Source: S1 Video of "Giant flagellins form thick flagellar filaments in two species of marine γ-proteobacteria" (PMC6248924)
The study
The authors compare flagellin (the protein subunit of the flagellar filament) across bacteria by sequence analysis, and examine two marine γ-proteobacteria, Bermanella marisrubri and Oleibacter marinus, whose genomes encode unusually long predicted flagellins, by light and electron microscopy.

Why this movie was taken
To screen live cultures for motility before electron microscopy. It shows B. marisrubri Red65 (DSM 23232, originally isolated from the Red Sea), with no mutation or drug treatment described. Cells were grown for 24 h in Marine Broth 2216 with 1% Tween 80 at 28°C, shaking at 200 rpm; a 5 µl drop was placed on a slide. Single panel, differential interference contrast, 100× oil-immersion objective, greyscale, no fluorescent marker. Playback speed is unaltered (real time), but the frame interval is not stated; of 843 frames about 422 are distinct, so many are repeats. No clock or scale bar is visible in the first and last frames. The paper does not identify individual objects in the field. A companion video shows O. marinus.

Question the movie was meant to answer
Do the cells in this culture swim, and if so, what proportion of them and how do they move?

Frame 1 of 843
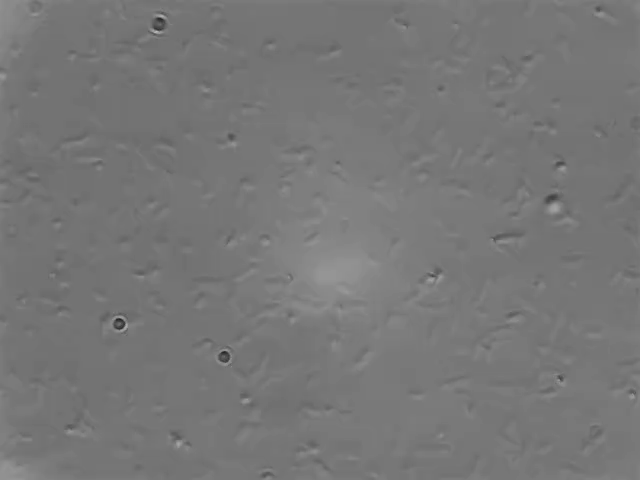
This is a suspension of *Bermanella marisrubri*, a marine bacterium whose cells would swim by turning flagella. In bacteria generally, an ion-driven motor in the cell envelope rotates a hook and a long helical filament built from thousands of flagellin subunits, pushing the cell through water that, at this scale, stops it almost as soon as thrust ends (PMC10866024). The conserved ends of flagellin pack into the filament core, while extra length in large flagellins usually lies in the variable central part exposed on the surface. The movie asks whether cells carrying such long flagellin genes can still swim, and how many do. A filament about 20 nm thick is too faint for DIC, so cell movement must stand in for it.

The culture is dense and mostly dispersed: over a hundred short and elongated rods, some apparently curved, lie in many orientations with no shared alignment, and a few sit close together, perhaps as pairs or small clumps. Many are faint because they lie out of focus, so cells occupy several depths of the drop. The small ringed bodies are not cells: they sit at almost the same places in the companion *O. marinus* video, so they are marks in the optics. The large ringed body is absent there and probably lies on this slide. One frame cannot separate swimmers from drifting or attached cells; directed paths that differ between neighbours would show active swimming.

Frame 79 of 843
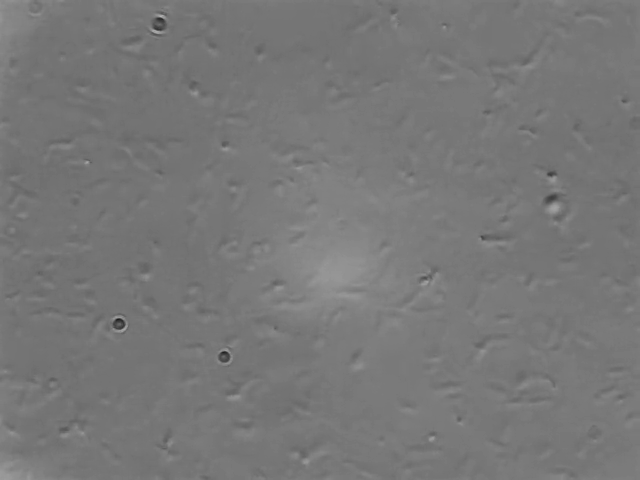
Most in-focus cells are being carried by the medium, but a few already swim through it. Well-focused rods and small clumps creep the same way by less than a body length, which is best explained by weak flow in the drop with Brownian jostling on top. The ringed bodies do not move at all, as expected for marks in the optics or, for the large one, something stuck to the slide.

Against this slow background, faint slender cells run straight in the opposite direction. One passes beneath the faint ringed body near the field's centre toward the bright clump, covering four to five body lengths in well under half the interval. Another starts beside the same ringed body and heads obliquely past the prominent rod by about four body lengths, its long axis lying along its path. Drift moves the cells around them by a small fraction of that and the other way, so turning flagella are the likely cause.

One bright cell or small clump stays near its place but switches repeatedly between an elongated and a compact outline. It is probably pivoting or tipping on end; a flagellar motor turning a tethered body could do this, but so could passive rocking. The swimmers are dim and soon lost, so no fraction can be given yet.

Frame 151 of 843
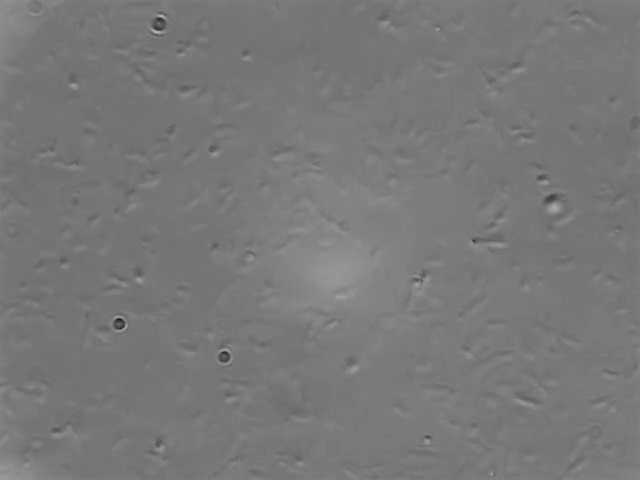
The in-focus cells still ride the flow, but several cells now swim, and they do so in opposite directions. Rods, pairs and clumps all creep the same way again by less than a body length. Meanwhile a slender cell comes in from beyond the prominent rod, slides past just below it and leaves on the far side, covering six to seven body lengths along its own axis. It heads roughly with the current but travels tens of times faster than the rod it passes. Another cell, above the field's centre, runs the opposite way for about eight body lengths in steps of similar size, and a third heads outward against the drift below the large ringed body for four to five.

Long runs both with and against the drift, at similar speeds and among cells that hardly move, cannot all be fluid layers carrying passive cells; rotating flagella are the likely cause. Their outlines dim at times and each identity is inferred from steady spacing and matching orientation.

Some drifting cells change between compact and elongated outlines, which fits rods tipping on end; Brownian rotation alone could do this. Most outlines still only drift.

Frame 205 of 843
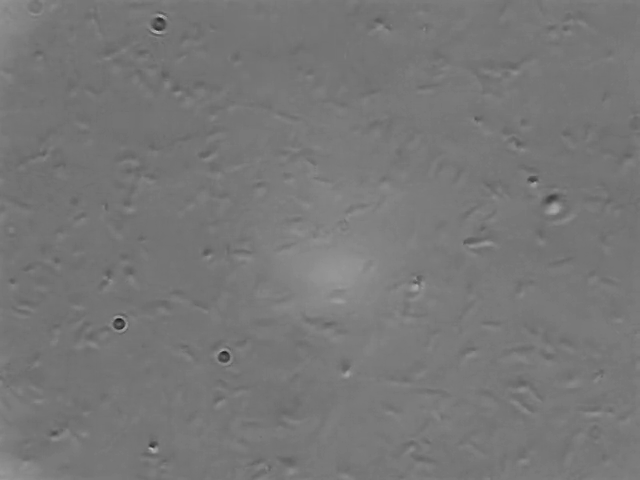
Swimming is plain again beside the bright clump. A faint, slender cell, or two joined end to end, moves along its own long axis toward the clump, against the drift that carries well-focused rods and compact cells the other way. Its path bends slightly and covers about three body lengths, and it passes the clump, its leading end emerging on the far side before its outline merges with the clump's. Neither stopping nor attachment is shown. Passive flow or Brownian motion poorly explains that run, so rotating flagella are probably pushing it.

Other cells swim at the same time. One lower in the field passes a bright compact cell and goes on in the same general direction for several body lengths, while another above the centre crosses about four to six body lengths nearly the opposite way. Opposite headings among slowly drifting neighbours argue against a counter-current.

The clump keeps alternating between elongated and compact outlines while drifting less than its neighbours, which fits loose attachment but does not prove motor-driven rotation. Most trackable cells still drift; swimming looks like a minority behaviour among them, though fast or defocused swimmers are easily missed.

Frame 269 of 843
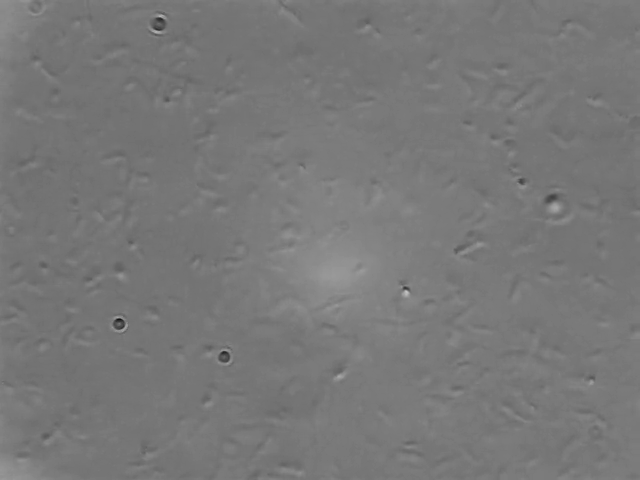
Drift and tumbling dominate the sharp cells, but swimmers keep crossing among them. Above the lowest ringed body, a short slender cell pulls away from a longer outline and runs obliquely, partly across the current, for about three body lengths in steady steps. Later another cell, above the field's centre, moves with the current for about two body lengths while its neighbours hardly shift. Flagellar thrust explains these better than flow, since nearby cells at similar focus creep by only a few per cent of that distance.

The prominent rod, the compact cell by the large ringed body and the bright clump all shift the same way by roughly a third of a body length or a little more, as expected if flow carries them. Because the clump now keeps pace with its neighbours, my earlier suggestion of loose attachment is weakened. It also stays compact through the later views, so sustained motor-driven rotation looks less likely.

The rod slowly turns its long axis by about 15° as it drifts. Nearby, a slender cell shortens to a compact, darker spot and then becomes faint and elongated again, probably tipping on end and back. Shear and Brownian rotation could cause both without flagella.

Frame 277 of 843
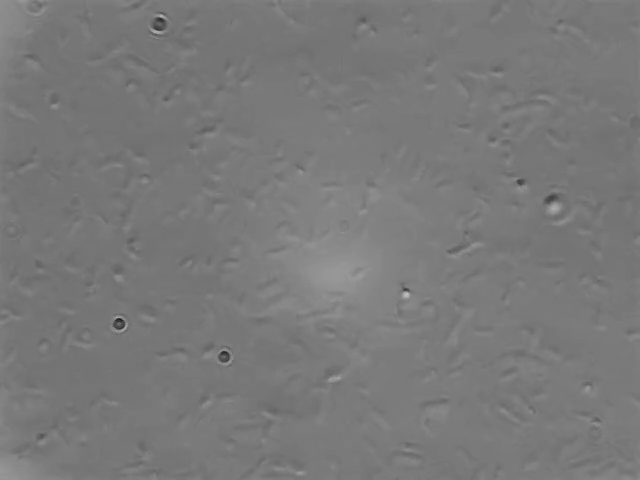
Passive transport accounts for the well-focused cells over this short interval. The prominent rod, the bright clump and the compact cell by the large ringed body all creep by less than a tenth of the rod's length, so any differences between them are too small to show attachment or slower fluid near the glass. Most of this small shift comes in the middle of the interval, where the recording seems to skip time, so cells that jump there need not be fast.

One bright, short cell swings its long axis round as it shifts with the drift, which shear or Brownian rotation could cause.

A faint slender cell emerges from the area of the large ringed body and moves outward, against the drift, by roughly a body length, lying along its path. Flagellar propulsion would explain this. However, its outline is partly hidden by the ringed body at first, so its start is uncertain. It is a swimmer candidate, while a fraction cannot be judged from so few frames.

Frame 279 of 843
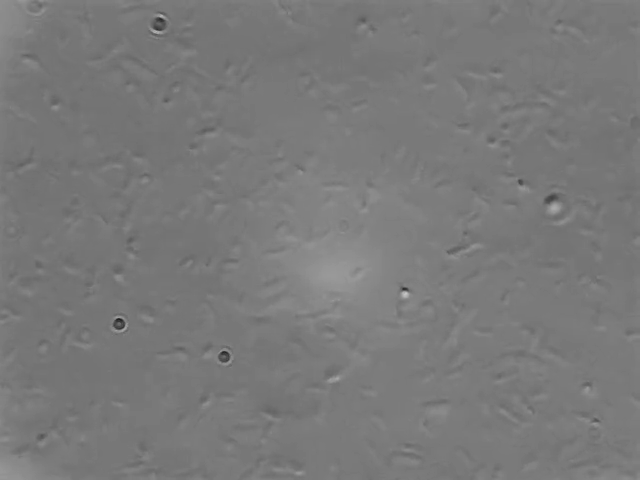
The best-focused cells hardly travel over this very short step, so it adds little about the swimming fraction. The prominent rod and the bright clump stay almost in place, as expected for slow drift sampled briefly.

The compact cell beside the large ringed body changes outline slightly instead. Its dark part stays put while its shape goes from nearly round to slightly elongated and slanted, so the cell is probably tipping from an end-on to a more oblique view. Brownian rotation could do this without a flagellar motor.

Just below it, a faint short cell becomes sharper and seems to shift by up to half its length, more than the well-focused cells nearby. Swimming could explain this, but so could a change in depth or confusion with another faint cell. One displacement cannot show a sustained, directed run.

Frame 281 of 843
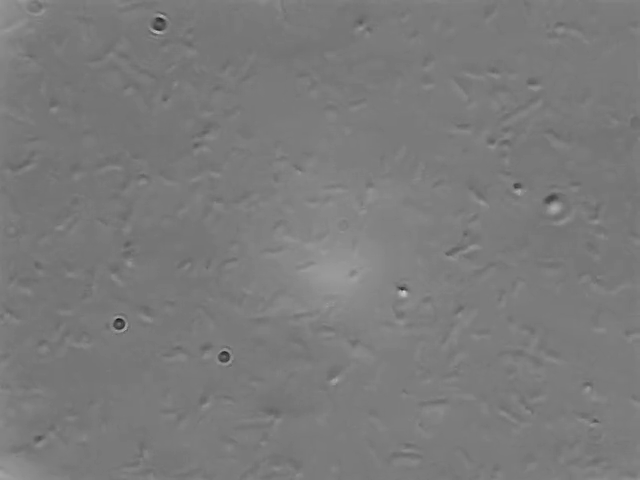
A cell near the field's centre probably swims during this step. A slender, slanted rod comes into clear view roughly a body length or more beyond a faint pair of similarly slanted cells, which is no longer distinct at its earlier position. If this rod was one of that pair, it moved nearly along its own axis and against the drift of the prominent rod, the bright clump and a compact cell nearby. Thrust from rotating flagella would explain this better than flow, but a different cell may instead have risen into focus, and one jump does not make a run.

The step is also longer than it looks: drift jumps by about three to four times its usual amount and faint cells change across the whole field, so the recording probably skips some time here. The jump therefore does not show an unusually fast cell, and other sudden changes may simply be several small ones added together.

The compact cell beside the large ringed body shifts with the drift and looks rounder again, as a free cell tipping by Brownian rotation would. Another bright cell swings its long axis with little travel, which needs no motor.

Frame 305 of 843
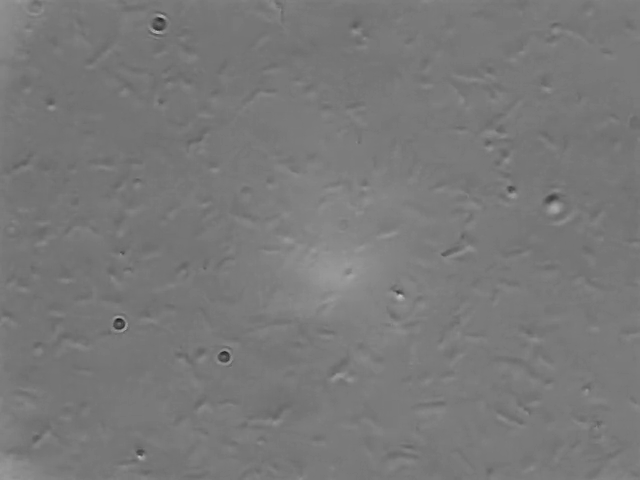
Cells are now clearly swimming, in different directions and at different speeds. The slender rod near the field's centre keeps going on the heading suggested in the last note, pointing along its own axis and covering three to four body lengths against the drift. It dims partway, where a second outline briefly overlaps it, so its identity through that stretch is inferred.

A better-defined swimmer passes just below the two lower ringed bodies: a slender horizontal cell visible at almost every step, which covers about seven body lengths along its own axis. It heads with the current but roughly forty times faster than the drift. A third, fainter cell crosses right through the centre, from the faint ringed body past the bright clump's side, in larger steps still.

Over the same time the prominent rod, the bright clump and the compact cell by the large ringed body drift by only about a fifth of a body length. Neighbours at similar focus cannot differ this much through flow, and Brownian motion would randomise such runs, so steady flagellar thrust is the likely cause.

Near the lower edge, a faint cell becomes compact and bright with little travel, probably by tipping on end or rising into focus. Most trackable cells still only drift.

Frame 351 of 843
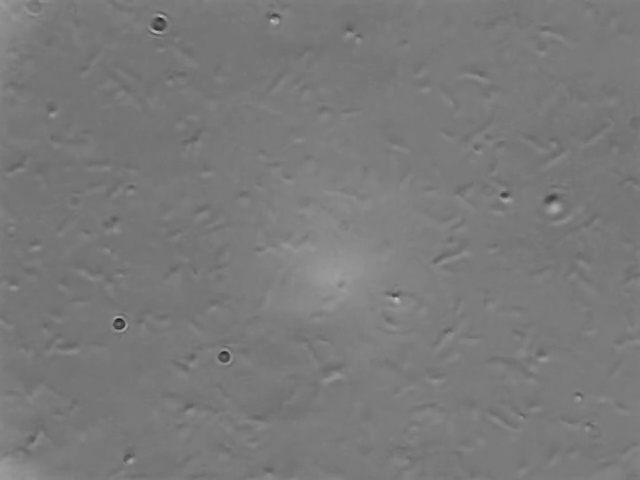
The slender rod near the field's centre continues its run, so it had not stopped swimming. It advances about two more body lengths on the same heading, against the drift, before its outline merges with small cells above the prominent rod and is lost.

Other swimmers are as clear. A slender cell comes from the opposite side, slides along the prominent rod and goes on past the centre, covering about six body lengths along its own axis while the rod beside it barely moves. By the compact cell near the large ringed body, a slender cell moves off obliquely against the drift and separates from a second one behind it, which makes one long outline resolve into two. Movement in opposite directions past nearly still neighbours points to flagellar thrust rather than layered flow.

The prominent rod, the bright clump and the compact cell by the large ringed body move together by less than a third of a body length. At the upper edge, a slender upright cell gradually becomes compact and bright, probably tipping end-on, which Brownian rotation could do. Swimmers are still outnumbered by drifting cells.

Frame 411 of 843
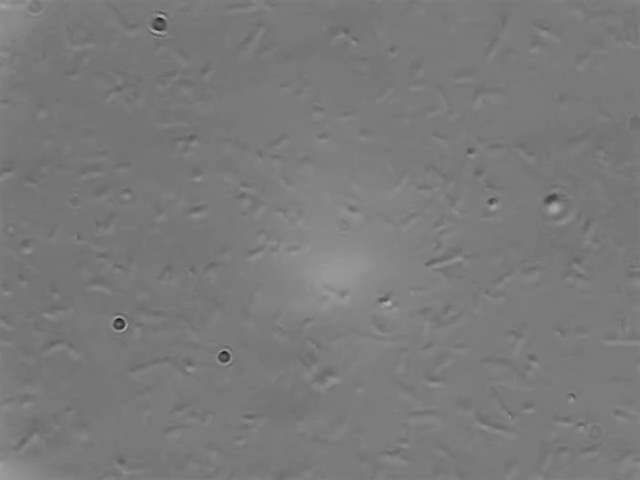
Flow and tumbling govern the sharp cells, while swimmers pass between them. Near one side of the field, a slender horizontal cell keeps advancing along its own axis against the drift, by about four body lengths in even steps. In the last third of the interval another slanted cell runs below the prominent rod, with the current, covering two to three body lengths while the rod shifts by a few per cent of that. Both are best explained by flagellar thrust.

Near the centre, a faint slender cell advances along its axis by about a body length, across or against the drift, and then comes to rest against a compact cell. It may have swum there and been held up, though its track is faint.

Tumbling is seen to reverse: the cell at the upper edge that had become compact and bright lengthens again into a slender, slanted rod while moving steadily with the current, so it probably tipped end-on and back through Brownian rotation or shear. The prominent rod, the bright clump and the compact cell by the large ringed body share one heading, the compact cell travelling furthest, as expected if flow speed varies with depth. The clump stretches obliquely, then rounds up again, which fits free rocking better than tethered, motor-driven rotation.

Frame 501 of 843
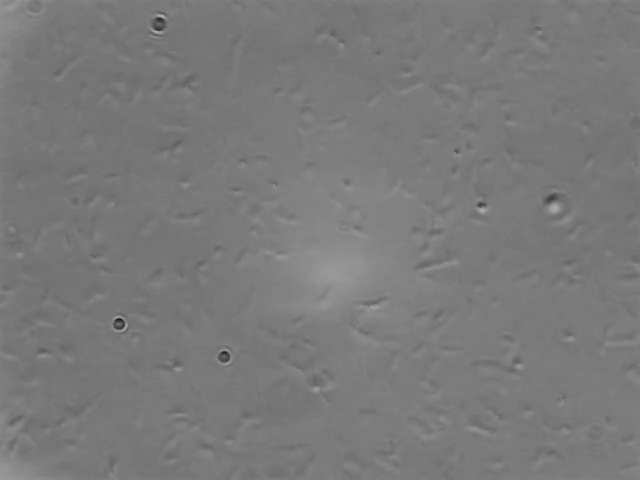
A sustained run shows that swimming continues, though flow and free rotation account for the sharpest cells. To one side of the field's centre, a slender cell travels with the current along its own axis for about seven body lengths, tens of times farther than its neighbours drift. The slanted cell that ran below the prominent rod also goes on for another two to three body lengths before it is lost among faint cells. Flagellar thrust is the likely cause of both.

The bright "clump" now looks more like a single long rod or a pair joined end to end. It stays compact at first, then opens into a slender, slanted outline nearly as long as the prominent rod and keeps it for the rest of the interval, so a body seen end-on has probably tipped into the focal plane. It drifts all the while with the prominent rod and the compact cell by the large ringed body. One slow tip without repeated cycling needs only Brownian rotation or shear, which further weakens motor-driven tethered rotation.

A second slender cell appears against the prominent rod, forms a V with it, then fades as its far end shifts slowly outward. It may be gliding past, but a cell drifting through focus would look similar.

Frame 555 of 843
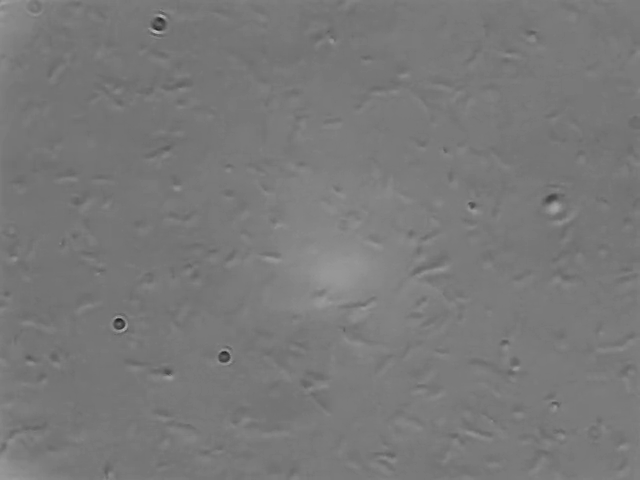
A cell beside the lowest ringed body is swimming, while the sharp cells are still carried by the current. It emerges from a dark cluster, then moves along its own axis past that ringed body by about three body lengths in even steps. It heads with the current, but drift moves its neighbours only a few per cent as far, so flagellar thrust is likely. Above it, a faint cell runs the opposite way, against the drift, for about four body lengths in still larger steps, which rules out a single faster fluid layer for both.

The prominent rod, the former "clump" and the compact cell by the large ringed body share the earlier heading but shift by different amounts, as expected if flow speed varies with depth. The former clump stays slender throughout, supporting the reading of one long rod or a joined pair.

One compact cell near the field's centre sharpens, becomes conspicuous, then fades while drifting at a steady pace. It probably crossed the focal plane by sinking, Brownian motion or flow, so fading alone should not be counted as swimming away.

Below the former clump, a strongly curved outline becomes straighter. Rotation of one curved cell or separation of two overlapping cells could explain this.

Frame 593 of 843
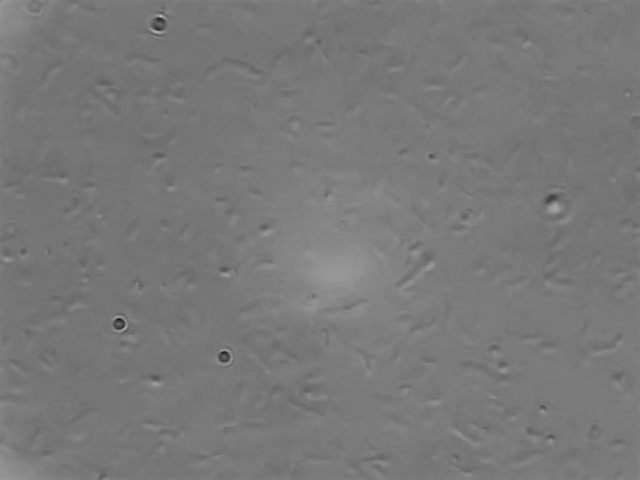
Flow carries most of the trackable cells, and the prominent rod reorients markedly. Its tilt barely changes at first, then steepens by roughly 15–20° within a few frames while the cell drifts by about a sixth of its length. The current appears to surge in those same frames and many faint cells change at once, so the recording probably skips time there, and the turn was slower than it looks. Shear, Brownian rotation or a brush with the slanted cell alongside could turn it; since it gains no forward run, flagellar thrust is not needed.

The former clump stays slender and drifts the same way. Below it, the curved outline breaks up into a short upright cell and a separate slanted or forked one. This favours overlapping cells over a single curved cell.

The compact cell by the large ringed body broadens and loses its crisp core, probably leaving focus, while another above it sharpens as it drifts. A rod newly clear toward the upper edge may have swum in or risen into focus. Early in the interval a faint slanted cell below the former clump seems to run with the current for about two body lengths, a probable but weak swimmer. The skipped time makes other runs hard to follow.

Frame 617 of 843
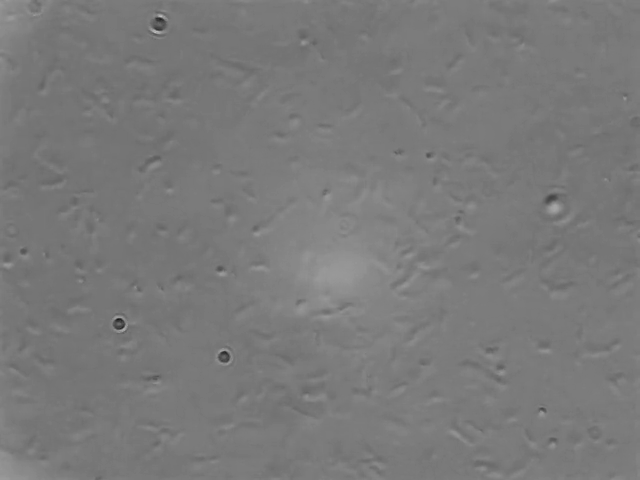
A compact cell to one side of the field's centre opens steadily into a slender outline about as long as the prominent rod. Its dark end only creeps with the current while the far tip moves out the other way by roughly a body length, in even steps. A long cell seen nearly end-on may be rotating into the focal plane, as the former clump seemed to do, and Brownian rotation or shear would be enough. A second slender cell sliding out from beside or beneath the compact one would look the same, and that would need thrust, since its tip advances against the drift several times faster than its neighbours move. The two cannot yet be told apart, so outline growth alone is not proof of either tipping or swimming.

The prominent rod and the former clump drift on by similar small amounts. The rod's upper end fades and a short, differently angled piece becomes distinct there, more likely a second overlapping cell than division at this speed. Below the former clump, the forked outline narrows and then blurs, which fits cells turning and leaving focus. I can follow no long run against the drift here.

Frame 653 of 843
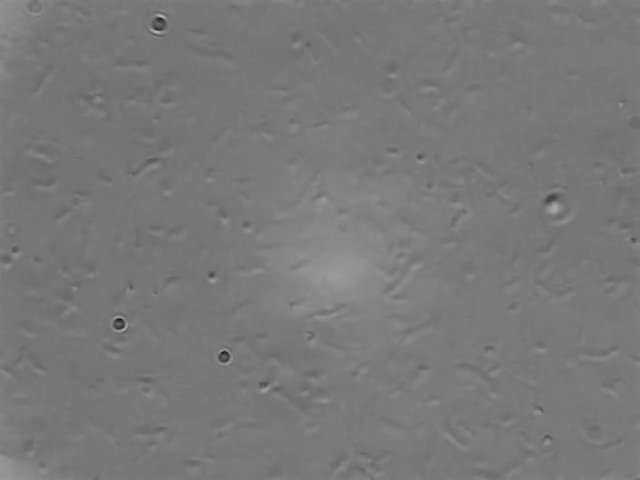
Several cells swim through a population that otherwise drifts and tips. Toward the upper edge, a short slender cell leaves a chain of outlines and runs obliquely for about six body lengths, crossing the drift at a steady pace. On the opposite side of the field, a slender cell pulls away from a compact one beside the lowest ringed body and goes on against the drift for about three. A fainter one passes under the faint ringed body at the centre and moves along its own axis, partly with the current, by several body lengths. Runs on such different headings, past neighbours that hardly move, are best explained by flagellar thrust.

The long outline that had grown from a compact cell now breaks: its dark end stays as a compact spot, while a slender piece remains separate about two body lengths away before fading. Two cells, one having slid away from the other, explain this better than one long cell tipping out and back. A second short outline also becomes distinct next to the spot.

A short upright cell near the centre becomes compact, probably turning end-on. The prominent rod and the former clump only creep on, so swimmers still look like a minority.

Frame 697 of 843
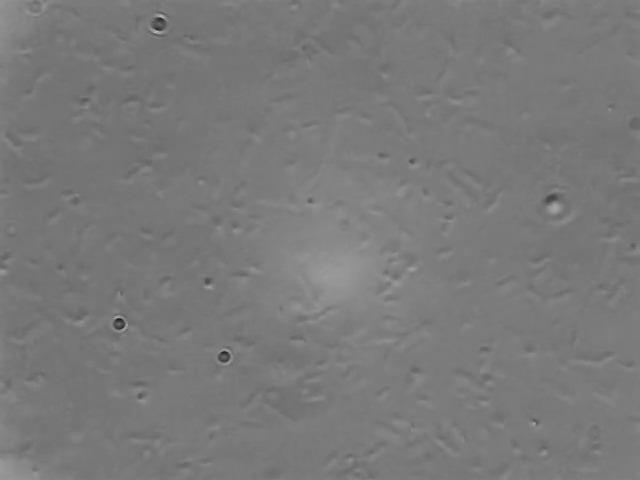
A new swimmer crosses the field while drift and tipping dominate elsewhere. It enters at one side, passes between the two lower ringed bodies and moves obliquely against the drift for five to six body lengths, its axis lying along its path at almost every step. The fainter swimmer from the centre also appears to go on along its earlier heading for a few body lengths more before it is lost. Flagellar thrust explains both, as nearby cells only creep.

Just below the field's centre, a second slender cell becomes clear against a long rod, which by its track is the former clump, and forms a V with it. The newcomer gradually steepens and its meeting point shifts along the rod before it fades. The cells may touch or merely overlap at different depths; slow pivoting needs only Brownian rotation or shear.

Above them, a pale cell becomes a compact dark spot and stays so while drifting, probably tipping end-on or changing depth. Compact cells across the field share the earlier heading but travel unequal distances, again favouring depth-dependent flow.

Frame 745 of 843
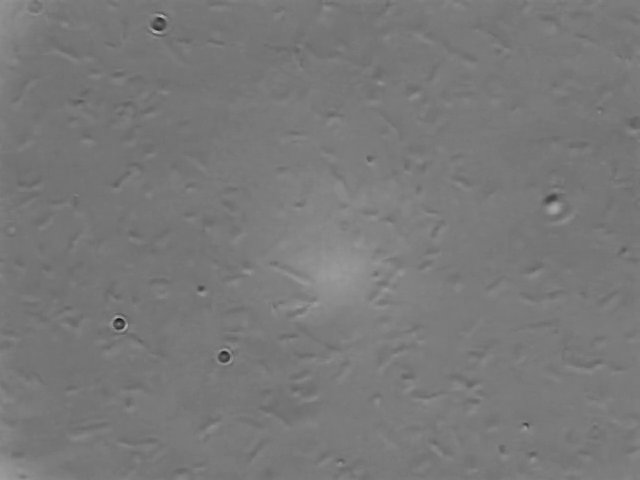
Cells swim past each other in opposite directions while the V near the field's centre only rocks. One slender cell, below and beyond the prominent rod, runs against the drift for about six body lengths in even steps, its axis along its path. A little lower, another runs the opposite way for about four to five, and a third crosses near the upper edge. Drift moves their neighbours by a small fraction of a body length, so thrust from flagella is the likely cause, and a single faster layer of fluid cannot explain both headings.

The slender cell and the long rod, the former clump, are drifting together. The slender cell becomes clear again after 697, so its fading in the last note was probably a focus change rather than departure. Its tilt flattens, steepens again as its near end meets the rod in a V, then flattens and leaves a visible gap. This reversal favours passive pivoting or overlap at different depths over a lasting joint; Brownian rotation or weak contact would suffice, though intermittent flagellar torque cannot be excluded.

The cluster of compact cells on the other side of the centre keeps its arrangement while drifting the same way, as flow would carry it. The compact spot between the cluster and the field's edge becomes short and elongated, supporting reversible tipping.

